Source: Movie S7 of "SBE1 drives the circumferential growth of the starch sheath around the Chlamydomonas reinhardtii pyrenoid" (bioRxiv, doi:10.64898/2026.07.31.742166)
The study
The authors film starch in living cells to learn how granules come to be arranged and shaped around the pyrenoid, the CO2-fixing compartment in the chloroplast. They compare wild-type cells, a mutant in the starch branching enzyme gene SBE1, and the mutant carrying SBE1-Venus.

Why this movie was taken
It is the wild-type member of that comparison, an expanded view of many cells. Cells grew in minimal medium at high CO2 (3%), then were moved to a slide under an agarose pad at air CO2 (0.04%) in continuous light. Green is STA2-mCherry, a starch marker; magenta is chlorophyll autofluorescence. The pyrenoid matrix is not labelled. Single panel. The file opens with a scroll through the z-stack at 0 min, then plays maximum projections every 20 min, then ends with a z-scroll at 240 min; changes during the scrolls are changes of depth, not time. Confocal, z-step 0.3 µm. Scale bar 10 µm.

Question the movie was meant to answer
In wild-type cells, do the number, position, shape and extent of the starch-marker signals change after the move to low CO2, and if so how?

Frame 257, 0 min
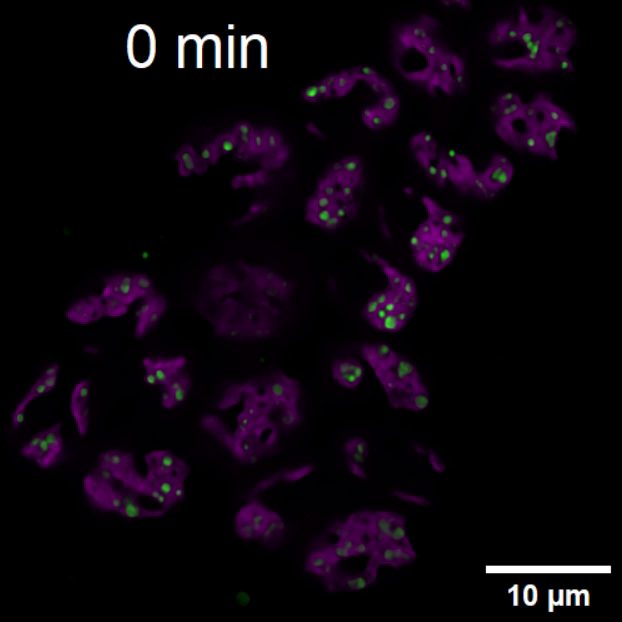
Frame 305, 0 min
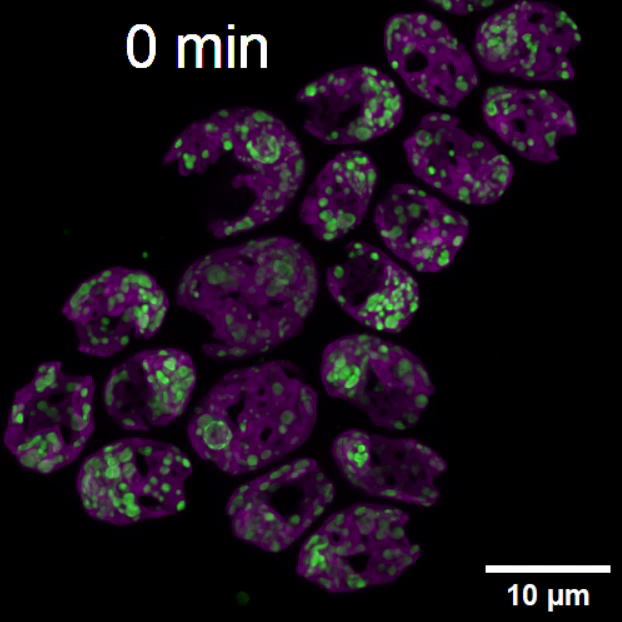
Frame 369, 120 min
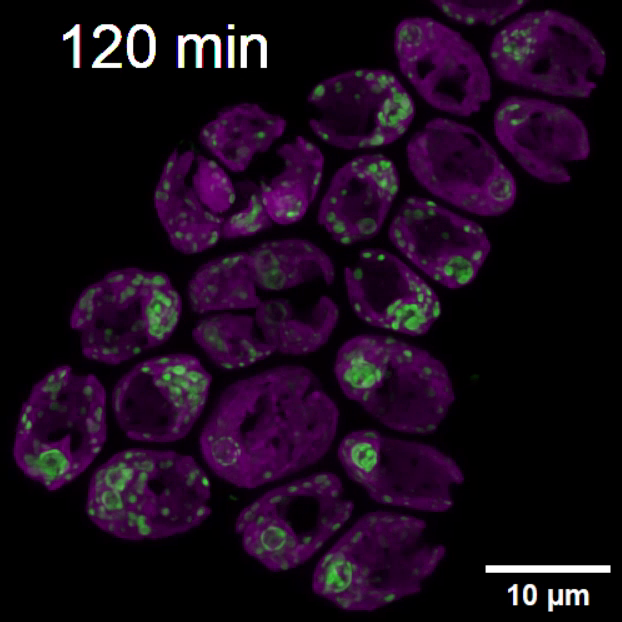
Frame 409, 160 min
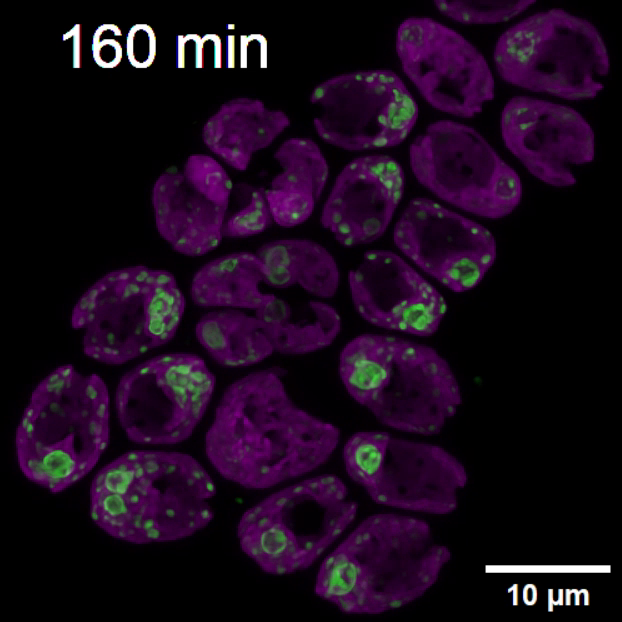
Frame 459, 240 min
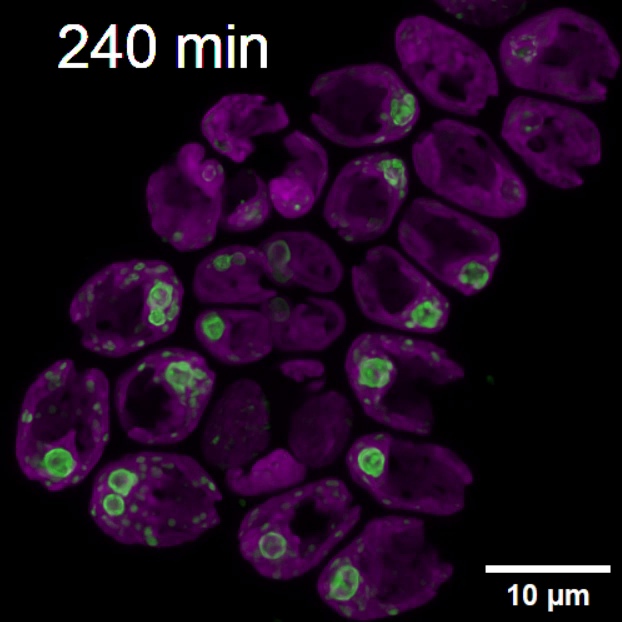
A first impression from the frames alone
The first cleavage may leave the sheathed pyrenoid region in one half, while the other half's daughters build new, brighter sheaths. At 80 min the cell has a vertical cleft and both adjoining STA2 rings lie in the right half. The left half shows only scattered small granules. By 120 min a second cleavage has put one ring or ring pair in each right-hand daughter. The left-hand daughters start with a diffuse patch or scattered granules, and by 200-240 min one has a bright closed shell and the other two or three small bodies. Daughters that visibly inherit a sheath stay faint, while daughters without one build strongly and lose their stromal granules. This is more specific than 'sheath divides with pyrenoid': one lineage seems to inherit and the other to assemble, in the same mother under the same conditions. The left half may still have inherited unlabelled matrix. The right-hand sheaths lie deeper, so part of their faintness is optical.

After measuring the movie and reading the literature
One half keeps the sheath; the other builds
In one alga dividing into four, ready-made starch shells were seen only in one half while the other half's two cells gained new ones; the source paper already reports such unequal inheritance and rebuilding, and much of the apparent difference in brightness comes from imaging depth.

The test the claim most needs, matrix imaging or full stacks at 60-120 min, cannot be run on this file, so whether the left half lacked a sheath stays open. What follows concerns one mother cell.

At the start the large central cell holds a single starch-lined pyrenoid. It rounds up and rotates, and by 80 min two touching ring-like bodies lie in the right half while the left shows only granules. From 120 min the upper right daughter has a ring with a crescent and the lower right one ring. Both left daughters then gain starch signal, the lower from 13 to 46 units as a closed shell forms and the upper from 11 to 21, while the right-hand sheaths stay flat or fall. That part of the observation holds.

The proposed contrast, faint inheritors against bright builders, is not a rule. The right sheaths sit in the last three slices, where chlorophyll is dimmer by about a third. Corrected three ways, the upper right sheath (118-147) equals or exceeds the upper left (108-121), and in the slice they share it is brighter, 81 against 57. Against my reading, the lower left stays brightest (143-155) and the lower right faintest (46-58), and the lower right is dimmer than the upper left even at equal depth. In Movie S2 the plate-rich daughter ends brighter, although the poorer one grows more. Loss of stromal starch happens on both sides, earlier on the right.

At 80-100 min the left half's chlorophyll was low. It then jumped within one 20 min step as left starch signal rose and right fell, which looks like the cluster turning in depth. The first stack did not reach the mother's far side. A diffuse patch was already in the lower left daughter at 120 min, so hidden plates may have come into view; I give that about one in four.

The paper states that one daughter often inherits most plates and the other few or none, and that the poorer ones rebuild in 90-180 min (Fig. 2). Movie S3 is titled for that event and shows it. Figs 1, 3, 4 and 6 show no dividing cell. Inheritance of the matrix by one daughter, with de novo formation in the other, is also described.

This is therefore another example of reported behaviour. One detail differs: ring-like bodies persist through cleavage in this cell, whereas the authors describe plates being disrupted before the furrow passes, and a neighbour's ring disperses before it divides. With one cell, no matrix label and 20 min sampling, that is a lead and not a result.

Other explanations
1. The left half also inherited a sheath or plates, hidden deep or below the stack until rotation at 100-120 min. About 25%. For: the chlorophyll and STA2 jump and the diffuse patch already in LL at 120 min. Against: no left ring visible at 60-100 min, and LL's closed shell emerges only gradually.
2. The 80 min cleft is not the first cleavage, so left and right are not two lineages. About 15%, overlapping with 1. For: a second, horizontal notch at 60 min. Against: at 100 min the right half appears to be the one splitting.
3. A real difference in sheath strength set by inheritance. About 5-10%. For: LL brightest, RL fainter than LU at equal depth. Against: RU is not fainter than LU, S2 shows the inheritor brighter, stroma is lost on both sides.
4. Bleaching of old plates against fresh label, the authors' own suggestion for late fading. Not separable here.

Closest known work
PMC13484568 (the source preprint, opened by DOI) is nearest: same unequal inheritance of plates and rebuilding; differs in showing scattered plates, not persistent rings. PMC10473226 (review, opened): about two-thirds of daughter chloroplasts inherit matrix by fission, in the remaining cases one takes it all and the other forms a pyrenoid de novo (citing Freeman Rosenzweig 2017, not opened); matrix, not starch. PMC13086578 (KEY1, opened in passages): matrix dissolves and re-condenses via several small condensates in two rapid divisions; LU's small bodies look compatible, but the passages read do not track starch. PMC13167743 (SAGA1/2, opened): no match for division terms. Left as new: at most ring-like sheath bodies persisting through cleavage, 1 cell.

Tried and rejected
Total sheath signal per daughter at 240 min: rejected, RU and RL may be cut off by the stack's end. Equal-depth comparison including LL: impossible, no shared slice. Tracking the left surface patch of 0-40 min into LL: impossible, the cell rotates. Upper-left divider as replicate: starch scattered and some chloroplast pieces abnormally bright, inheritance not assignable. Lower divider: no daughter sheath by the end. Field-wide bleaching or focus loss: field chlorophyll steady at 78-83, though that does not exclude STA2-mCherry bleaching. The depth correction uses chlorophyll as a stand-in for mCherry on deconvolved, contrast-adjusted images, so it is approximate.

